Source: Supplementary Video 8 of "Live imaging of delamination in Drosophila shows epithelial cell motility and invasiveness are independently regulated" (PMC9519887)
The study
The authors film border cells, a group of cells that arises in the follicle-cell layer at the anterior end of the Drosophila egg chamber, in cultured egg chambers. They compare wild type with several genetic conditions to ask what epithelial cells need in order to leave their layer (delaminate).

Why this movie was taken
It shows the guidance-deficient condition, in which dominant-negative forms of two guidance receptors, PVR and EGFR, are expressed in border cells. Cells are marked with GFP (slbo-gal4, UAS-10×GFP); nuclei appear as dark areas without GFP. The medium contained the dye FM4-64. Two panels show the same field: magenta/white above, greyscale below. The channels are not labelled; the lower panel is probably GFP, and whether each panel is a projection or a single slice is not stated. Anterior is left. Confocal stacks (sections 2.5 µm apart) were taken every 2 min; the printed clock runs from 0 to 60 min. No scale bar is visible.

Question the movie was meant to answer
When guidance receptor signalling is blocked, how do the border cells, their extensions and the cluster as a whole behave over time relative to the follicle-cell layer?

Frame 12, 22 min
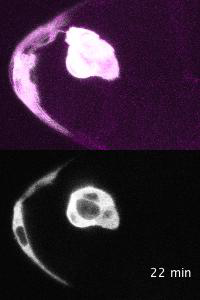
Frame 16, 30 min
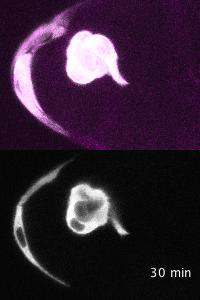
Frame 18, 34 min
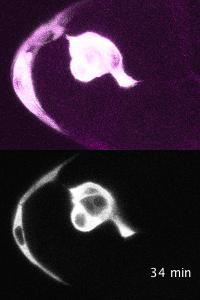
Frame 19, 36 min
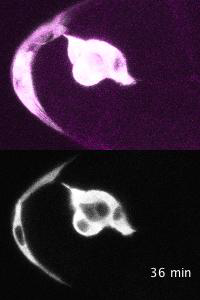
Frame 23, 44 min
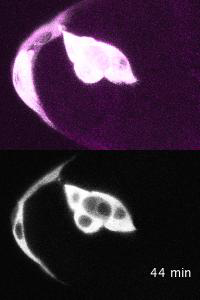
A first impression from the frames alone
Border cells visibly separate from the follicle layer, then twice reach back to about the same patch of it. The frames show a thread at 22 min, a dark gap in both views at 24-32 min, then a strand that meets or overlaps the layer by 36 min. The cycle repeats, with a gap at 54 min, a thread at 56 min and a splayed process by 58 min. Delamination is usually treated as a one-way step, but here it looks reversible. Inference: a persistent adhesive patch on the layer, or residual affinity for it, recaptures rear protrusions when no forward front dominates. A very thin membrane tether surviving the gaps and guiding regrowth is the main alternative.

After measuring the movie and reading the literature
Detached border cells reach back to their layer
In one fly egg chamber where border cells could not sense their guidance signals, the cell group pulled off its home layer, then within about ten minutes stretched a cell back to the same area and appeared to touch it again; a second, less clear cycle followed.

Whether this happens in other guidance-deficient chambers, and why, could not be tested: there is one detached chamber, no z-stack, no adhesion marker and no wild-type movie long enough after release.

What is seen is this. Border cells are expected to leave the follicle-cell layer once and move on. In this chamber, with two guidance receptors blocked, the cluster let go and then met the layer again, twice in two visible separations, but only the first has a clean gap.

A thread links cluster and layer at 22 min. From 24 to 32 min the projection has a gap up to about 11 pixels wide, and the grey level that joins the two falls from above 100 to 22-30. I find no clear leftover thread at 24-30 min, although the same test picks out the 22 min thread. A spike then grows from the rear of the cluster and joins the layer from 36 to about 46 min. In the single slice the facing patch of layer doubles in brightness at 42 min, and a bead lies in the gap at 42-44 min. Evidence against contact: the slice still shows a small gap in most of these frames, and the patch also brightens somewhat at 56 min, when nothing touches it. I put physical contact at about 75%.

The second cycle is weaker. A faint ridge survives at 54-56 min, and the contact at 58-60 min rests on the projection alone, with a 12-16 pixel gap in the slice.

What brings the cell back is inferred, not shown. Both returns land within a few pixels of the release site, which fits a sticky site, but that place is also close to the nearest part of the layer. A tether is a fair rival: wild-type cells in Video 1 trail a beaded thread as they depart. The simplest reading is that unguided protrusions grip whatever surface is near. The cluster centre drifts forward throughout.

The source paper uses this movie in Fig 4B and places delamination at about 28 min, inside the first gap. It analyses the 30 min before that point, so the re-contact falls outside its analysis; I found no mention of it in the text, Figs 1, 4, S1, S4 or the supplement text.

The nearest opened paper describes a delaminated nonstop cluster with back and side protrusions (PMC8129793). What remains as new is renewed contact with the layer after a visible release, in one chamber. Of the other three movies opened, one detaches (wild type) and shows no return before it ends; two never detach.

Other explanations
1. Surviving tether that guides regrowth, about 25%. For: wild-type Video 1 trails a thin beaded thread from about 90 to 114 min; a faint ridge remains at 54-56 min (2 of 2 frames of the second gap). Against: 0 of 4 frames at 24-30 min show a clear ridge, with the 22 min thread as positive control. A GFP-poor membrane tube is not excluded.
2. Persistent adhesive patch or residual affinity (first reader's view), about 15%. For: both returns land within a few pixels; before detachment the process also withdrew and re-spread there (upper-panel patch 230 at 0 min, 93 at 8 min, 213 at 20 min). Against: this is also close to the nearest part of the layer in the projection during the gap (search limited to columns left of x=64), so geometry predicts it. Adhesion was not measured.
3. Overlap in projection without touching, about 20% for the first return, about 40% for the second. For: slice gaps in most frames; sections are 2.5 um apart; patch brightening also occurs at 56 min without contact. Against, first return only: the bead and the 42 min peak of 153.
4. Layer movement, drift or display effects, under 5%: the layer edge stays at about (31-34, 61-64) in the gap while the spike grows from the cluster.

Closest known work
Nearest: PMC8129793 (opened). nonstop mutant border cells tumble and protrude in all directions; a cluster that had delaminated (its Video 5) had 28.5% back and 62% side protrusions. Same: rear and side protrusion after detachment. Left as new: that such a protrusion meets the layer again after a visible release, in 1 chamber.
PMC9519887 (source, opened): same movie and detachment point; no re-contact in passages read.
PMC6718686 (opened): Misshapen loss gives several protrusions and clusters that stay attached; cites myosin at the rear in detachment. Differs: failure to detach.
PMC11519390 (opened): CYRI loss leaves single border cells lagging. Differs: none described as returning to the layer.
PMC5382290 (opened): rotating and running modes; no return in passages found.
PMC9556596 (opened): no match to the searched words, so not used.
Source reference 30, on extensions in guidance-defective border cells, was not read and may show rear extensions.

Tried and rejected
Duplicate frames, saturation and layer movement as causes: rejected. Visible GFP tether at 24-30 min: not found, with the 22 min thread as positive control. FM4-64 (red) display showed no separate strand in the gaps, but it is faint and mixed with GFP, so it excludes nothing. Single-slice proof of the second contact: failed (gap 12-16 px). Layer brightening as a contact marker: weakened, because it also rises at 56 min without contact. Wild-type control: the movie ends too soon; projection joining level falls from 167 at 112 min to 62 at 120 min without recovering. shg and early guidance-deficient movies: no detachment to test. Ten literature searches found no report of return; coverage is limited to open papers found by title or abstract.

